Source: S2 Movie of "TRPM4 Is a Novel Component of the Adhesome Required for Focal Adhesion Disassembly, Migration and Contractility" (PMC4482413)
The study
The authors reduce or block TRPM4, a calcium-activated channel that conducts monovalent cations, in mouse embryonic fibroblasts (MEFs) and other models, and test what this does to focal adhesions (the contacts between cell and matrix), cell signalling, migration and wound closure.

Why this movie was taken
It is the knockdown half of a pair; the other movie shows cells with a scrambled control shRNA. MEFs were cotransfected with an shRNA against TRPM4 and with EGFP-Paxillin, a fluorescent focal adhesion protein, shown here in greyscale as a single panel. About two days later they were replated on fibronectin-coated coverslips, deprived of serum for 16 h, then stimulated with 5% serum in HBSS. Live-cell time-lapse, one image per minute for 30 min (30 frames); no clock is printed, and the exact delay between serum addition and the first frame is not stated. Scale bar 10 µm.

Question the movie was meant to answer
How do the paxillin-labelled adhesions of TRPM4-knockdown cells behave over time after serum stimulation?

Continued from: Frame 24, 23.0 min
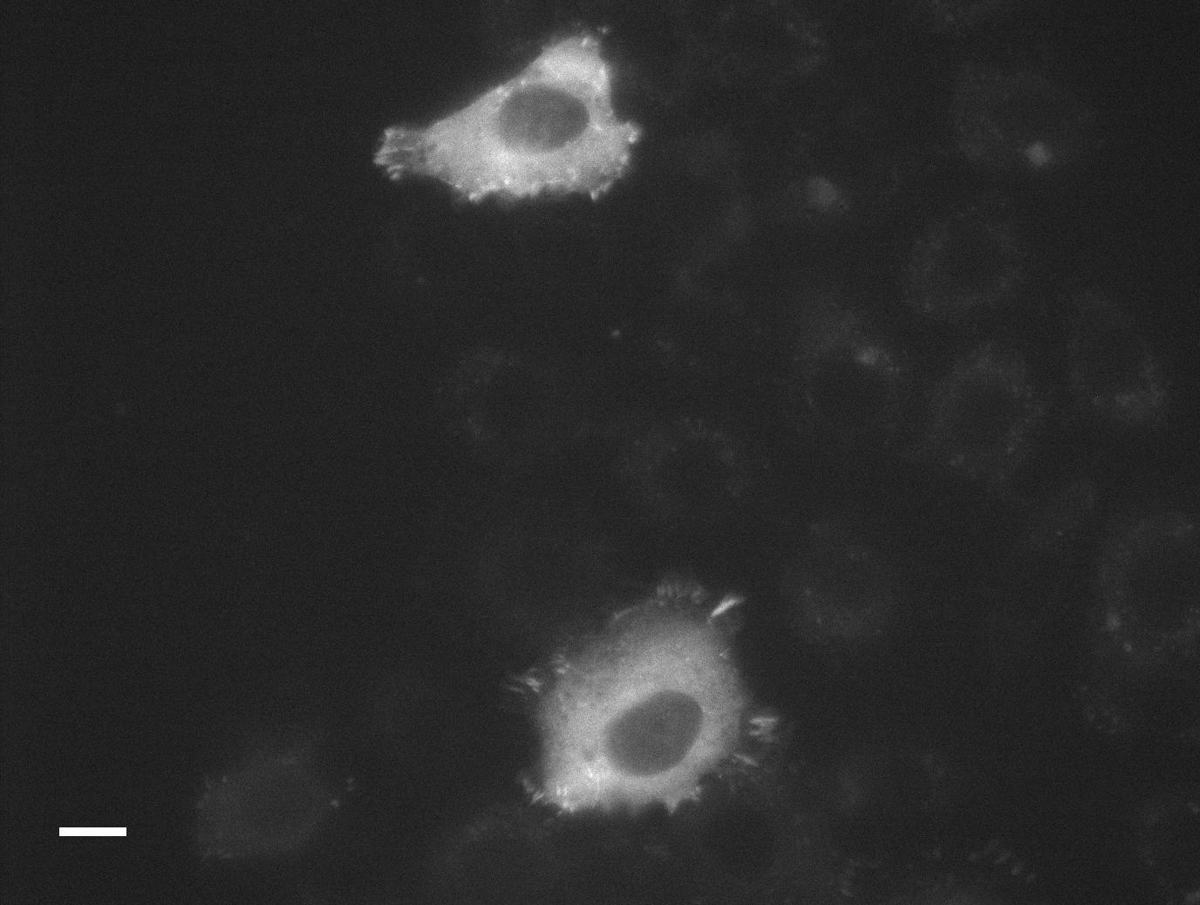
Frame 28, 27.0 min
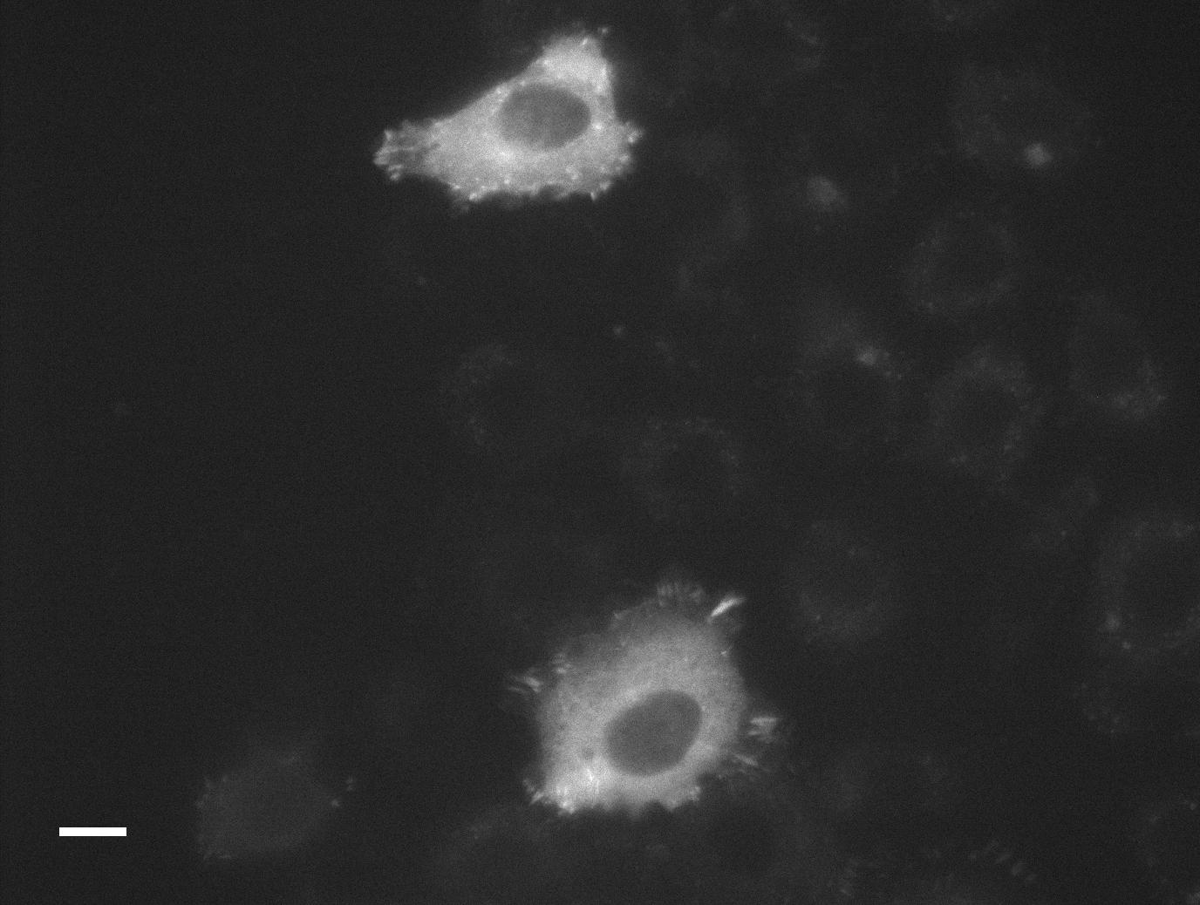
The upper cell goes on pushing thin membrane out between and beyond its anchors while those anchors hold. The veil lobe beside the large contact nearest the tapered end extends by about 1 µm between 23 and 27 min, leaving that contact slightly inside the margin, while the lobe at mid-underside keeps its reach. On the upper side of the tip's neck a ragged ruffle rises from about 25 min and spreads outward. Small lamellipodia or ruffles, probably driven by Rac and branched actin, would explain all of these. No distinct row of new adhesions marks them, so they may not be attached to fibronectin. The centre of the neck stays thin and the rim puncta at the tip do not advance.

In the lower cell, a pointed projection on the lower edge becomes blunter as the margin beside it fills in. A compact contact on the flank below the long streak now looks like a short forked streak, a sign that some small adhesions are being reshaped. The long streak and flank clusters remain in place. Edge activity therefore still fails to become migration.

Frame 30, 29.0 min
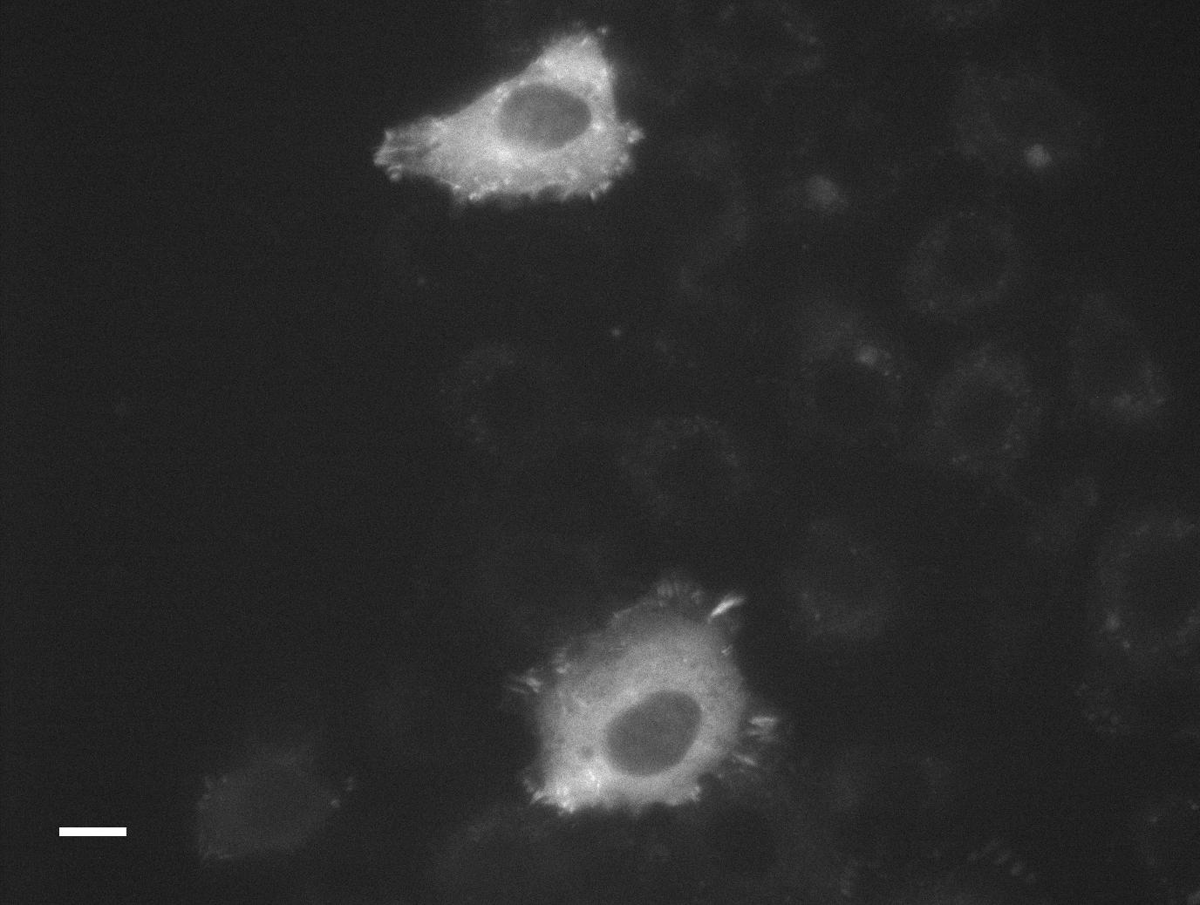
Both cells finish the movie on most of the anchors they started with, and the thin edges of the upper cell are still moving. On the upper side of its tapered neck, the ruffle broadens by about another half micron and smooths into the margin, so cytoplasm now fills the angle between the tip and the upper flank. The gaps between the strands do not refill: the neck keeps the low haze it reached by about 20 min, roughly half the starting level, so the thinning has lasted. The veil past the underside persists without spreading much or gaining clear adhesions, so it has not become a productive lamellipodium.

The lower cell's long streak, top-corner contacts and flank clusters are in place. Over 29 min, then, large adhesions neither clearly dissolve nor slide, and neither cell migrates, despite active edges. That fits slow adhesion turnover, but it is not a signature of TRPM4 loss by itself: in the scrambled-shRNA movie the large peripheral contacts of two bright cells also hold their places for 30 min.

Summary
Fibroblasts grip fibronectin through integrin adhesions, which bring in paxillin and carry actomyosin tension. Migration requires new adhesions to form at the front while older ones disassemble. Here, two strongly EGFP-Paxillin-positive cells kept most of their visible anchors for 29 min while the membrane and cytoplasm between them moved. In the lower cell, the long streak and the flank clusters persisted throughout. A fold at its upper corner settled by about 11 min, and a row of short parallel adhesions beside it, resolved from about 3 min, persisted to the end. In the upper cell, small contacts gained paxillin strongly over the first 7–11 min. Its tapered tip lost about half of its cytosolic haze by 20 min and did not refill; the apical notch filled by 11 min, the blunt corner swelled and settled between 15 and 23 min, and thin veils pushed past the underside from about 20 min and past the neck from about 25 min. Margins bulged outward by roughly 1–3 µm, filling concavities between anchors in both cells, and each cell's area grew by roughly a tenth. The cells thus spread slightly without translocating.

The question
In these cells, established adhesions are long-lived after serum: the lower cell's long streak and flank clusters hold from 0 to 29 min without clear sliding or disassembly. Small contacts are more dynamic, mostly by gaining paxillin (upper cell, 1 to 11 min); a pair on the lower cell's lower margin weakens between 5 and 15 min, but rising haze could explain that. For scale, most paxillin-labelled adhesions in NIH 3T3 fibroblasts last under ten minutes, though many live longer [PMC3136503]. The movie answers the descriptive question partly: large peripheral contacts turn over slowly, while turnover of small or buried ones is unresolved. The scrambled-shRNA movie does not show the opposite. Its two bright cells also keep their large peripheral contacts for 30 min; the difference visible by eye is that many more paxillin streaks appear across their undersides, especially after about 15 min. That could mean more adhesion assembly in control cells, or a plane of focus settling nearer the glass. With two cells on each side and knockdown unverified here, slow disassembly cannot be pinned on TRPM4 loss from this pair.

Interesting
First, margins fill out between fixed anchors, such as the upper cell's notched upper flank (0 versus 15 min) and the lower cell's underside (0 versus 29 min, about 3 µm). Protrusion may be separated from adhesion renewal. I am fairly confident of the bulging, less of the mechanism; image Lifeact with paxillin by TIRF and inhibit Rac or Arp2/3.

Second, both nuclear profiles grow, by about 30% in the upper cell (mostly between 5 and 20 min) and about 10–15% in the lower, while haze over the upper cell's body falls. Spreading may flatten the cell and its nucleus. My confidence in the change is moderate, since focus and overlying haze could contribute; confocal stacks with a nuclear marker would measure height and volume.

Third, a dim neighbour at lower left draws in its lower corner by about 2 µm between 7 and 23 min, and the small streaks at that corner are reoriented and shifted inward while puncta on its opposite side persist. Adhesions in this field can therefore remodel within 15 min. It may be a weak EGFP-Paxillin expressor, and whether it carries the shRNA is unknown. I am fairly sure of the shape change, unsure of its cause; compare adhesion lifetimes across expression levels, with TRPM4 stained in each cell.

